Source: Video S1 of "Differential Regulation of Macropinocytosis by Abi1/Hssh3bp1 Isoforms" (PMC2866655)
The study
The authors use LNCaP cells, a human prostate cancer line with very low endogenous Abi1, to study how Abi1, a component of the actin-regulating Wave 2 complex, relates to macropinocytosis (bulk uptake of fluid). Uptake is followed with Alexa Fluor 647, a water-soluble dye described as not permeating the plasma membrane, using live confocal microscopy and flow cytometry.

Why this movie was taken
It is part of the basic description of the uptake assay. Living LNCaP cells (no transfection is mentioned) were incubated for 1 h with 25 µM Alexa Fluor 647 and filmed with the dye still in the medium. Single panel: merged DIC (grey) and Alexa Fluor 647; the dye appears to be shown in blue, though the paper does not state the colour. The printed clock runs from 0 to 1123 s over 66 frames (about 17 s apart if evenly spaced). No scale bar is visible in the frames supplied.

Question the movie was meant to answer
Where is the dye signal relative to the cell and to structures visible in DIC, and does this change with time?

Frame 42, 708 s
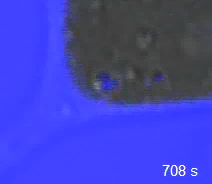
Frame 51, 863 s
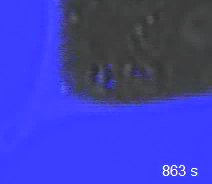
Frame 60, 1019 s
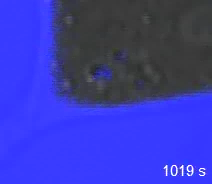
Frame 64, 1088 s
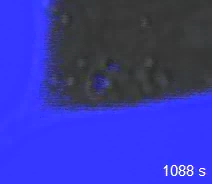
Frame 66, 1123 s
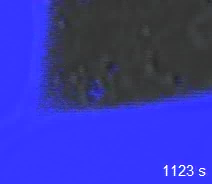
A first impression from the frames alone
The thin rim and extension become hard to see as the thick corner advances. The rim and tapering extension are clear in DIC from 0 to about 794 s. From about 828 s the lower arc looks flatter and fainter, and it is barely visible by 1054–1123 s, while the dark cell body advances toward that corner. The late 'spreading' may therefore be thick cytoplasm flowing into, or rounding up from, a withdrawing lamella, rather than new actin-driven protrusion. That would also explain why vesicles are not carried forward. The DIC grey level falls through the movie, so loss of contrast is a serious alternative.

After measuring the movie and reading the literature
The cell's rim fades but is not withdrawn
In this one cell the thin border that seems to vanish late is still visible in the companion transmitted-light movie; much of the fading is a darkening picture, and on the left the true outer edge moves outward with the thick body, while the rim narrows near the corner for reasons one movie cannot settle.

The question was whether this LNCaP cell withdraws a thin margin while thick cytoplasm flows into its corner. Three tests are missing and cannot be run: height, a membrane marker, and dye brightness, which is clipped. Everything below is one cell. Video S2 is its plain DIC channel, a control rather than a repeat.

The fading is real on the screen, but the rim does not vanish: in S2 both rim and extension can be followed to the last frame. Medium grey falls to 0.72 of its earlier level. After correction, contrast is kept at 0.90 or more in 6 of 9 positions. Three go against a purely display-based account: left row 40 (0.80) and the bottom arc at columns 110 and 140 (0.53 and 0.68), where the loss exceeds the dimming. The first reader was therefore partly right about the lower arc.

Tracing the two borders separately decides most of the rest. On the left, from frames 44-48 to 62-66, the outer DIC edge moves out 13-18 px and the dye border 15-22 px, in 4 of 4 rows. That margin is not withdrawing. The nucleus shares a 3 px shift in frames 47-51 but none in x in 51-61, and does not go left afterwards, so stage drift is unlikely, though a nucleus is not a fixed marker. The same edge moved inward over the first dozen frames. A reversible edge movement, a familiar behaviour, is the simplest inference; its cause is untested.

Evidence on the other side is also present. The bottom outer edge moves in by 2-3 px in 3 of 4 columns, nearly all before frames 49-53. The rim narrows by 3 px or more in 5 of 8 positions, most near the corner (26 to 14 px at column 90), at every dye threshold tried. Thick cytoplasm may be filling the corner webbing. Equally, DIC sharpness rises through the film, and a lower section through a wedge-shaped edge would narrow the dye-filled rim (inference from dye exclusion; principle). Sharpness and gap share a trend (rho -0.50), but their frame-to-frame changes do not (rho -0.02), so focus is neither shown nor excluded.

The paper warns that extensions cannot be analysed in this background, and Fig. 2B shows the rim without comment. The disappearance is an effect of dimming plus an unresolved optical or geometric change, and withdrawal is contradicted on the left. Interest is low. Z-stacks and a membrane marker in many cells would settle the corner.

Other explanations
A. Thick cytoplasm fills, or rounds into, a withdrawing lamella (the finding). For: rim narrows by 3 px or more in 5 of 8 positions, most near the corner (34 to 24, 26 to 14); bottom outer edge in by 2-3 px in 3 of 4 columns. Against: left outer edge advances in 4 of 4 rows; the bottom shift is almost over by f49-53, while the dye border keeps going out near the corner. These outcomes match the finding's own refutation test. As main cause 0.12; as corner filling without withdrawal 0.4.

B. Axial drift or tilt; a lower confocal plane through a wedge-shaped edge shows a larger dye-free area. For: sharpness rises, the nuclear ring comes into view, bottom contrast falls; over f41-66 sharpness correlates with corner gap (rho -0.50) and with bottom contrast (rho -0.45). Against: these are shared time trends; the frame-to-frame changes in sharpness and gap do not correlate (rho -0.02); only the left outer edge advances. As part of the rim narrowing and bottom fading 0.5; as the whole cause 0.1.

C. Dye dimming moving the clipped border. For: cannot be measured; late border noisier. Against: the outer edge moves in the independent DIC; thresholds agree on rim width. Whole cause 0.05; a contribution to narrowing cannot be excluded.

D. Stage drift. For: shared -3 px in f47-51. Against: nucleus x 0 in f51-61 and not leftward in f61-66. Whole cause 0.05. The nucleus can move inside the cell, so this is not proof.

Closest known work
Nearest opened: PMC3914813, which describes and models protrusion-retraction cycles of cell edges, with periods of about 12-18 min and amplitudes of 5-14 µm. Same: an edge that goes in, then out, on a minutes scale; differs: other cells, actin network modelled, larger amplitude. PMC8798040 (opened): dye exclusion reports cell volume; same principle, but a calibrated chamber rather than one confocal section. PMC7407199 (opened): WAVE complex, which includes Abi1-3, in lamellipodia and retrograde flow of fibroblasts and melanoma cells; no fluid-dye rim. PMC2866655 (opened): same movie, no edge dynamics. Left as new: only that this one LNCaP corner shows a narrowing dye-filled rim, cause unresolved.

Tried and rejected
My first claim that the fading is mainly display was too broad: the per-position split shows real contrast loss in 3 of 9 positions. My first statement that S1 carries the rim at half contrast was also wrong; it is about a third (S1 12.8 and 18.0 grey levels early, against about 40 and 49 in S2). Bottom-edge tracking from y = 80 locked on vesicles and was redone from y = 100. The steepest-rise tracker jumped to a vesicle at f26; the dark line was used instead. Straight-edge registration gives no usable y shift. Interior-texture drift matches are poor (r about 0.6). The focus-rim correlation vanished in frame-to-frame differences. Searches for inflow and focus-artefact precedents found nothing close.

